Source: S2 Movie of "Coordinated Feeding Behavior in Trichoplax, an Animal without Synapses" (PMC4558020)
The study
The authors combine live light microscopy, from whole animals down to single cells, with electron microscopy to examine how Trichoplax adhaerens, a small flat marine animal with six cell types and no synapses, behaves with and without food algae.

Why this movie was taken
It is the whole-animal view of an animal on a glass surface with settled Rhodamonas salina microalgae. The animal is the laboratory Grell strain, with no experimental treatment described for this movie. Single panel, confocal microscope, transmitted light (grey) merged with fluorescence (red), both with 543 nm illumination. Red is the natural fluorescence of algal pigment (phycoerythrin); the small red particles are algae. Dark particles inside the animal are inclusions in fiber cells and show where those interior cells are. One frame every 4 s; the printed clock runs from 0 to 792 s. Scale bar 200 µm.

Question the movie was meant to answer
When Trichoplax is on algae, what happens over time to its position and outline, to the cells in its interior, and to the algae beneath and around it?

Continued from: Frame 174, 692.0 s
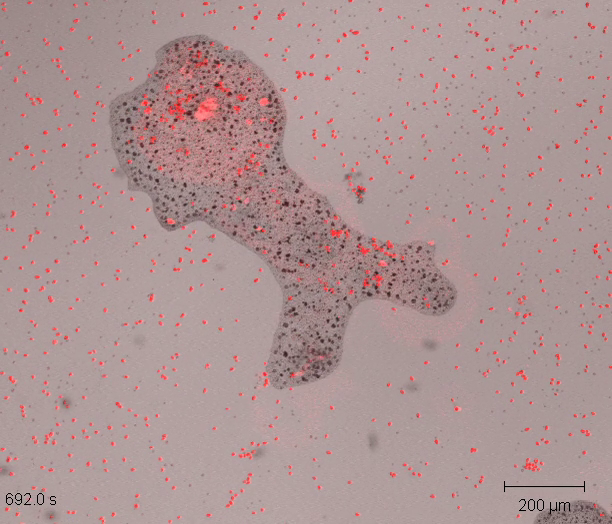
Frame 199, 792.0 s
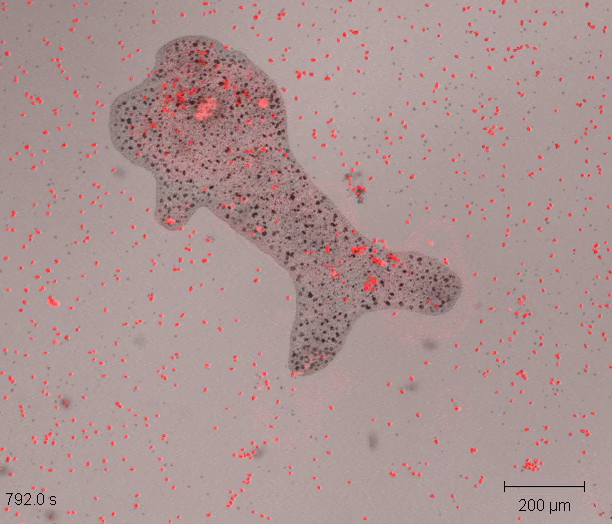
The animal ends the movie late in its second digestive pause and contracting again: the leading lobe holds its front while the tissue behind it reshapes. The footprint, steady until now, shrinks by about 6%, much as it began to do before the first departure. The lobe-waist margin draws in another 60 µm or so, but the corner beside the alga stays put and becomes a finger, strengthening the snag interpretation. Interior tissue goes on streaming out of the lobe at about 1.2 µm/s until roughly 710 s, then reverses and flows back toward it at 1.2-1.5 µm/s. The arm follows, remaining broad to about 744 s and then drawing in about 50 µm. After 760 s the flank's upper corner retracts, leaving an alga on the glass. Shifting contraction and local ciliary drive probably cause this.

The phycoerythrin field continues to even out toward the waist, without new lysis, while its core hardly moves. The back-and-forth flow beneath a steady lobe rim supports churning, though in the waist contraction also carries the tissue. An algal clump at the lobe's outer rim moves in and out of the outline between about 756 and 768 s and is clear of the body by 776 s. It may have been swept along the rim by cilia or lifted off the upper surface, so expulsion from beneath is uncertain. The neighbouring animal leaves without contact.

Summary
Trichoplax feeds by gliding onto algae, flattening and stopping, rupturing some of them and holding the contents beneath its body. Here the animal glides at about 5-6 µm/s, draws in its trailing arm and halts by about 48 s, having spread over about 20% more glass. At 56-64 s the interior of its upper lobe and flank contracts briefly, and at 64 s algae in about six patches there begin spilling phycoerythrin. Pigment rises until about 115 s, then spreads and dims beneath a nearly stationary body whose interior churns in bouts (72-124 s and 168-248 s).

The body then contracts by about 15-20% (200-384 s); after 320 s one lobe glides away, stretching the sheet and exposing pigment. That lobe spreads and stops by about 448 s, contracts at 464-472 s and alone begins a second lysis pulse at 468 s. Churning follows, then streaming into the other lobes; by 792 s the body is contracting again. From other work, ciliary beating drives the gliding and lipophil secretion the lysis, and some animals contract as lipophils secrete (PMC12013895); secretion and cilia are not resolved here.

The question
The animal alternates travel with pauses. Its outline goes from lobe and arm (0 s) to compact and scalloped (88 s), then to three stretched lobes (360-792 s), and its footprint swells for each pause and shrinks before departure. Algae lyse in discrete patches only after the animal stops (64-88 s and 468-492 s), while many beneath it and nearly all outside stay compact. Pigment is mostly retained until tissue withdraws (312-384 s).

The movie answers clearly for position, outline and algae. It also shows that interior cells churn after lysis: inclusions swirl, surge and reverse at about 0.7-2.5 µm/s beneath a fixed rim, often carrying algae. It cannot separate fiber cells from the epithelia that may move them, and during reshaping (248-424 s) deformation hides churning. It does not show what triggers stopping, contraction or lysis.

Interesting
1. One lobe contracted and fed while the trailing lobes, over old pigment and compact algae, showed neither response (464-492 s). Feeding control may be regional. I am fairly confident of the pattern but not the cause, since algal condition could differ. Placing fresh algae under one lobe, with calcium or secretion imaging, would test it.

2. In both meals, separate patches began to lyse within one 4 s frame of a brief contraction of the same territory (56-64 s and 464-472 s), yet neighbouring algae survived. Confidence in the coincidence is good; which comes first is unresolved. Contraction might trigger primed lipophil cells, secretion might provoke contraction, or one signal might drive both. Fast imaging of labelled lipophil granules with contraction blocked, or with candidate peptides applied, would distinguish these.

3. Faint phycoerythrin exposed around the flank and arm remained at 472 and 792 s, keeping a recognisable outline. Freely diffusing pigment should disperse, so some is probably bound to mucus, which placozoans deposit where they pause (PMC6737977), or to glass. Persistence is clear, binding is a guess. Photobleaching recovery and mucus staining would test it; binding would also weaken my diffusion estimate for the pools.

